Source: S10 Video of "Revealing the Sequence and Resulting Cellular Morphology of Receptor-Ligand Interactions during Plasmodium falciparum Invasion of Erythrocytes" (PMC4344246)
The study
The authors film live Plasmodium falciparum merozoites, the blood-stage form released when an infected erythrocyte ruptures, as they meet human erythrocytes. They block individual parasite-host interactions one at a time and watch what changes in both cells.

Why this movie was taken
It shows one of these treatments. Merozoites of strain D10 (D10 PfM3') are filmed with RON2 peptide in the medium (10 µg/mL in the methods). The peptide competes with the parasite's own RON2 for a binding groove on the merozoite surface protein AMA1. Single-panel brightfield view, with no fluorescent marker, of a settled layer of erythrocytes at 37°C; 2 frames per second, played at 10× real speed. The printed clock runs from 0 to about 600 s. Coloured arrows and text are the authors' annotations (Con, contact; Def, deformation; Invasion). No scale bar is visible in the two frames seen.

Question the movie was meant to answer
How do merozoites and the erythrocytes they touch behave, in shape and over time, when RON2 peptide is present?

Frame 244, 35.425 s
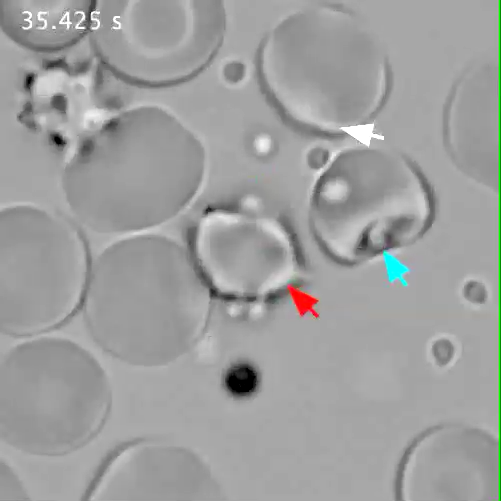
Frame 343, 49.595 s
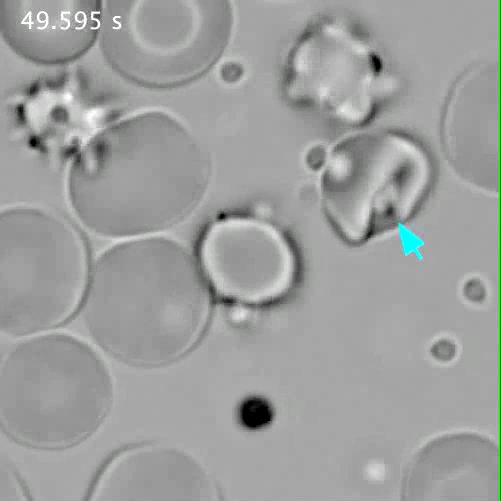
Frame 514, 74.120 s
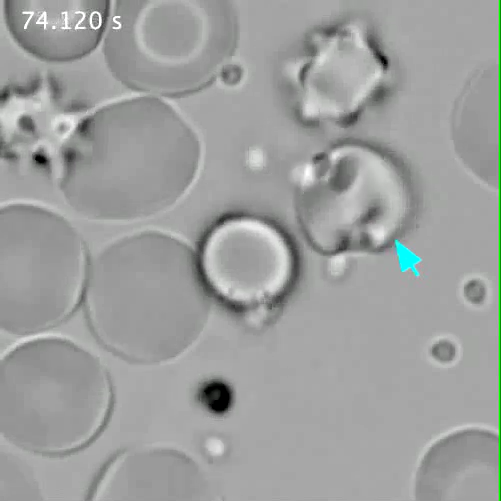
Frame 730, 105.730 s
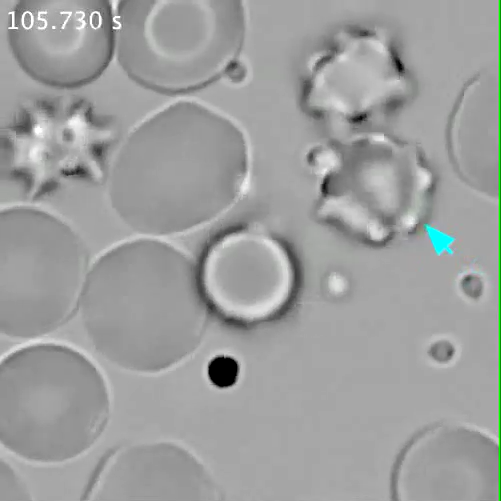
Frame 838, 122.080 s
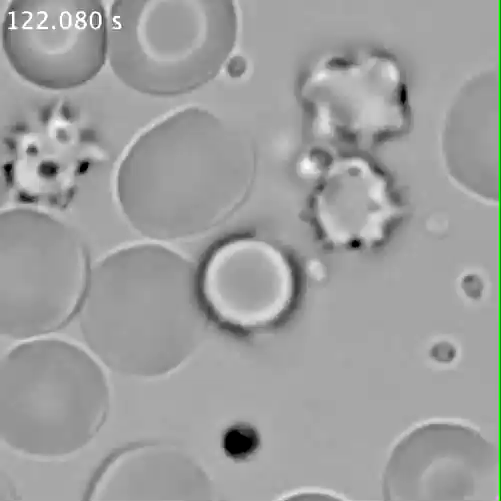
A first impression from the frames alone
Smooth sphere without a spicule stage: where does the spare membrane go?. Seen: the central cell goes from an angular, jagged-rimmed body (about 22-35 s) to a smooth sphere by about 50 s. The two other reacting cells pass through obvious knobs and spicules. The sphere is about 30% narrower than the original disc and keeps that width to the end. Established: a normal red cell has roughly a quarter to a third more membrane than a sphere of the same volume needs. If volume was kept, that excess must be hidden in sub-resolution spicules, shed as vesicles, drawn into tethers, or internalised. Vacuoles around one or two entered merozoites would account for only part of it. The notes concluded that water loss is not required but did not follow the membrane area. Several merozoites attacked this cell at once, so a strong, simultaneous dose of calcium or rhoptry lipid may push it past the spiky stage. That link is a guess.

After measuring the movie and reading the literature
Attacked red cell rounds into a smooth ball
One red cell touched by several malaria parasites shrinks within seconds to an angular body, loses its corners over about half a minute and stays a ball; this looks like the usual spiky response carried to its end, though where its spare membrane went cannot be seen.

Not shown, first: where the membrane went, and why this cell rounded. Neither can be tested in brightfield, and the claim rests on 1 of 3 reacting cells.

When Plasmodium merozoites discharge into a red cell, the cell usually becomes spiky (an echinocyte). The first reader thought the central cell skipped that stage and became a smooth ball, leaving spare membrane unexplained.

The rounding is seen. The outline falls from about 126-129 px to 97 px by 30 s, mostly within about 2 s, and to 87 px by 48 s, then holds at 86.6 ± 1.0 px. But the cell is crenated from about 30 to 50 s, with corners and dark knobs. Edge irregularity declines from 0.115 to 0.031 at about 64 s and 0.02 later, with rim bumps to about 85 s. So the spiky stage is short and sparse, not absent. The final ball is smoother than its neighbour, whose dots the same measure detects.

Near-smooth balls also occur in 3 of 5 other movies, in about 3 of 13 reacting cells. An S8 cell (cytochalasin D) smooths from obvious spicules, edge CV 0.097 to 0.029, its dots fading. An S1 untreated cell goes from disc to polygon to near-smooth ball with fine stubs; one S2 cell rounds with dots. S11 shows none and S3 ends too early. All three comparison cells show some dots or stubs, whereas the central cell shows none clearly. That counts against an exact match and leaves membrane loss open.

With textbook dimensions, equal-volume rounding predicts a diameter ratio near 0.71; measured 0.68-0.77 by edge choice. Volume change is neither required nor excluded. The surplus membrane is inferred. Unresolved spicules are the likeliest store; shed vesicles are the main rival. The S8 cell's body widened from 60.6 to 66 px as its spicules shrank; the central cell showed no such change.

Multiple attack as the cause is not supported: in S8 the smooth cell had about 3-4 merozoites in view and a cell with about 4-6 stayed spiky. These are eye counts in few cells.

The source reports echinocytosis with RON2 peptide (Fig 3C) despite only 2 invasions in 10 ruptures (S2 Table), and slow recovery after AMA1 loss, but no smooth sphere that I found. PMC8206130 already measures host area, rounding and the echinocyte I to III sequence, with R1-peptide tethers. What remains is one long-lasting, smooth-looking cell: a further example of a known response, of limited interest.

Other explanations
1. Membrane truly lost by vesicle shedding, about 20%: fits lasting smoothness and absence of clear spicules. No burst of particles was noticed in the frames viewed, but they were not counted (free merozoites look alike, vesicles are below resolution). Untested.
2. Tethers or internal membrane as the main store, about 5%; as a partial store, likely. Merozoites sit just off the sphere with a suggested link at f2381-2500.
3. Focus, or a cup or disc seen along its axis, about 5%. Neighbouring discs keep their size and the ball stays round while drifting for 9 min; height was not measured.
Separate question, the cause. Many merozoites at once push it past the spiky stage: about 10%, not supported. S8 cell A (smooth) had about 3-4 merozoites in view before reacting, cell B (kept spicules to f4257) about 4-6; an S1 cell with few in view became near-smooth. Too few cells for a test. Swelling of the central cell: under 10%, as diameter is flat from 50 to 600 s.

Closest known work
PMC8206130 (opened), the nearest: light-sheet 4D imaging measures host surface area and reduced volume, reports the invaded cell becoming more spherical, scores echinocyte I to III (sphere with 10 or more spicules), shows echinocytosis with R1 peptide and cytochalasin D without entry, external tethers with R1, and no Gardos link. Same: rounding, membrane area, AMA1 blockade. Left as new: only one cell whose outline looks smooth, with few spicules before it, for about 9 min. 
PMC4344246 (source, passages and figures opened): echinocytosis with RON2 peptide. 
PMC9712106 (keyword passages opened): echinocytosis depends on the PCRCR complex; no sphere found. 
PMC2739839 and PMC2920911 (abstracts only): calcium-driven microvesicle release; disc to echinocyte to sphere series with mercury.

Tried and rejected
Frozen frames: rejected. Near-smooth rounding as special to RON2 peptide: rejected (S1, S2, S8). 'No spicule stage' as stated: rejected. Volume from diameter: abandoned, edge choice alone shifts diameter by about 13%. Automatic outlines failed where cells touch (main right f1 and midleft; S1 f1, f381; S8 'pre' values 94 and 95 px), so no S8 narrowing ratio is given. Vesicle count: not possible here. Multiplicity: counter-examples only.

